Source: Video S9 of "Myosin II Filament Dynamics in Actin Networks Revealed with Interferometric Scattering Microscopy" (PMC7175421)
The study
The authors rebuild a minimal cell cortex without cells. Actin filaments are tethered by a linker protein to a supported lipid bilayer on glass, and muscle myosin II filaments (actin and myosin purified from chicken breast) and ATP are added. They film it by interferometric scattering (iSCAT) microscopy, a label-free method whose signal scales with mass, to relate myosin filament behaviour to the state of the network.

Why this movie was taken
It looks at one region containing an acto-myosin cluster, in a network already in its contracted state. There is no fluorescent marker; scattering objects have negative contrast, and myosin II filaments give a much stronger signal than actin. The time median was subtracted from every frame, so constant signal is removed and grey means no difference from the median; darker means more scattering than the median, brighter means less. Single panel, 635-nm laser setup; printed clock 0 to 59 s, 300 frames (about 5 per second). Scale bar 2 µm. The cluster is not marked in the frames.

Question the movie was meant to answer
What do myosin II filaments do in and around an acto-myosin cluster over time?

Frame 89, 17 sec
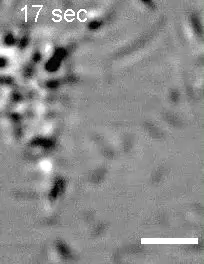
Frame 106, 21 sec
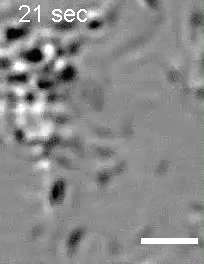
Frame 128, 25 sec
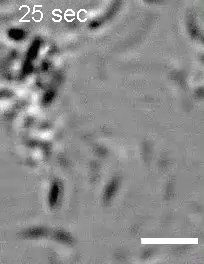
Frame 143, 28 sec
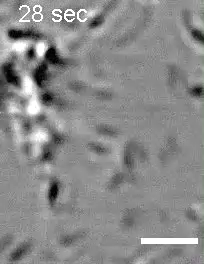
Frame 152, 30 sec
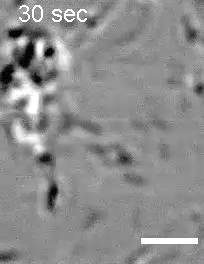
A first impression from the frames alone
Large myosin rods follow the same hooked path to the cluster, turning in the same sense each time. The frames show two large rods about 20 s apart (roughly frames 106-163 and 212-270). Each starts below the strong rod, slides away past it, rises to the same bend and then turns back to the flank, so the heading turns by well over 90 degrees, anticlockwise as displayed. A straight radial aster would not give this. Inference: long-lived actin around the cluster may be bent or swirled and keep one polarity along its length, so myosin supply is tangential first and radial last. A rod on the far side of the strong rod at frame 206, just before the second run, hints that the track starts further round the cluster, but continuity is not proven. Two large runs in one region cannot establish chirality.

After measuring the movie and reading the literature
Myosin rods reach a cluster round a bend
Beside one dense actin-myosin cluster in an artificial cell cortex, myosin rods flow one way along a bent corridor that turns by about 90 degrees towards the cluster, which suggests bent actin tracks, although only one of the two large rods can plausibly be followed all the way round.

In this rebuilt cell cortex, myosin II filaments feed a dense actin-myosin cluster. The first reader saw two large rods take the same hooked way to it, turning in the same sense. What cannot be tested comes first: actin along the route is not visible or labelled, polarity is unmarked, and no other deposited movie films a cluster fast enough. Bent polar tracks are therefore an inference.

What is seen is narrower than claimed. Two of two large rods start below the strong rod and run up-right at about 0.5-0.6 µm/s to bends 0.5-0.9 µm apart; what leaves the bend heads up-left to the cluster, a turn of about 90° (94° and 85°), anticlockwise as displayed. One of two, the first, can plausibly be followed right round, with a pause of 3-4 s among other rods. The second joins a rod already on the inward leg, and the darker joined object almost stops. None of the six automatic tracks that turn strongly spans the whole hook.

The stronger evidence is the stream. Of moving tracks, 31 of 35 on the outward leg, 11 of 11 at the bend and 20 of 22 on the inward leg go with their mean heading (61°, 143°, 158°). Kymographs along four nested hooks are 90-99% forward. Shuffling frames removes directed tracks. The lower flow persists between half-minutes, just above a generous null; the upper flow does not. Distance to the masked cluster falls even on the outward leg, so the approach is oblique rather than tangential, with the caution that the mask misses the cluster's tail.

The simplest reading is myosin walking on bent, like-polarity actin. Network actin moves at about 20 nm/s in the paper (Fig. S2G), too slow to carry the rods. Transfer at a junction of straighter filaments fits the pause and the merging, and remains a live rival. Chirality is unsupported: 3 of 13 turning tracks go clockwise, and tracks at one edge share their actin.

The source paper says rods enter from multiple directions, and its Fig. 4 shows this region. Its Fig. 3D prints curved and U-shaped tracks without direction or comment. The nearest other paper opened, on curly-bent actin, reports mostly counter-clockwise ring rotation with muscle myosin II, while the ezrin tether did not appreciably bend actin. What is left as new is a one-way bent feed at one cluster edge: real, modest, and not shown to be general.

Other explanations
1. Hand-over at a junction of two straighter filaments: about 40% for at least some rods (overlaps with the best explanation), about 20% as the whole account. For: pause of A, T-shaped meeting and merging of B, automatic tracks of A and B ending at the bend. Against: some smaller streaks cross the apex on the kymographs without an evident stop, judged by eye, and an outer track curves smoothly.
2. Linking error: about 5% for the pattern; it does apply to run B after f256. Against: each leg and the bend have their own consistent heading, which needs no linking across the bend; shuffling removes directed tracks.
3. Actin flow or vortex carrying rods: about 5%. Against: paper's actin speed, and slow features (the slow rod of run B, the slow ridge on the outer kymograph) sit in the stream while rods pass or catch up. Local actin speed here was not measured.
4. Intrinsic chirality: about 3%. The ezrin tether did not appreciably bend actin in Palani 2021; no independent tracks here.
5. Drift or median-subtraction artefact: under 2%.

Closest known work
Nearest: PMC7175421 (source, opened): same movie, and curved tracks in Fig. 3D. Left as new: the one-way direction along a bend leading to one cluster, with counts.
PMC8315802 (Palani 2021, opened, passages read): curly, Rng2(1-189), bends membrane-bound actin anticlockwise relative to the plus end; with muscle myosin II most rings rotate counter-clockwise (34/36). Same kind of bilayer, actin and myosin II; differs because curly does the bending, the ezrin tether did not appreciably bend actin, and actin rings move rather than myosin filaments heading for a cluster.
Not opened beyond the search opening: PMC3545444 (Vogel 2013; myofilaments walk on, break and compact membrane-bound actin), PMC12867714 (Chara myosin XI, chiral curved actin motion), PMC5316839 (vortices, stars and asters in HeLa cells).

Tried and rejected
Results against the finding: (1) run B is not one rod after f256. (2) None of the six automatic tracks turning over 60° runs from the outward leg to the flank. (3) 3 of 13 tracks turning more than 30° in the lower region go clockwise; 4 of 35 outward and 2 of 22 inward tracks run against the stream. (4) Upper region: 8 of 29 opposed, R 0.44, no persistence between halves (0.00), so no whole-cluster swirl is shown. (5) Distance to a thresholded cluster mask falls throughout the outward leg (A 4.6 to 3.5 µm, B 4.8 to 3.9 µm by f134 and f242), which argues for oblique approach rather than tangential passage; the mask omits the lower tail of the cluster, so it is not decisive. Mirror-image test in the upper right: too few directed tracks (5). Literature searches found no direct match; limited to open-access titles and abstracts.

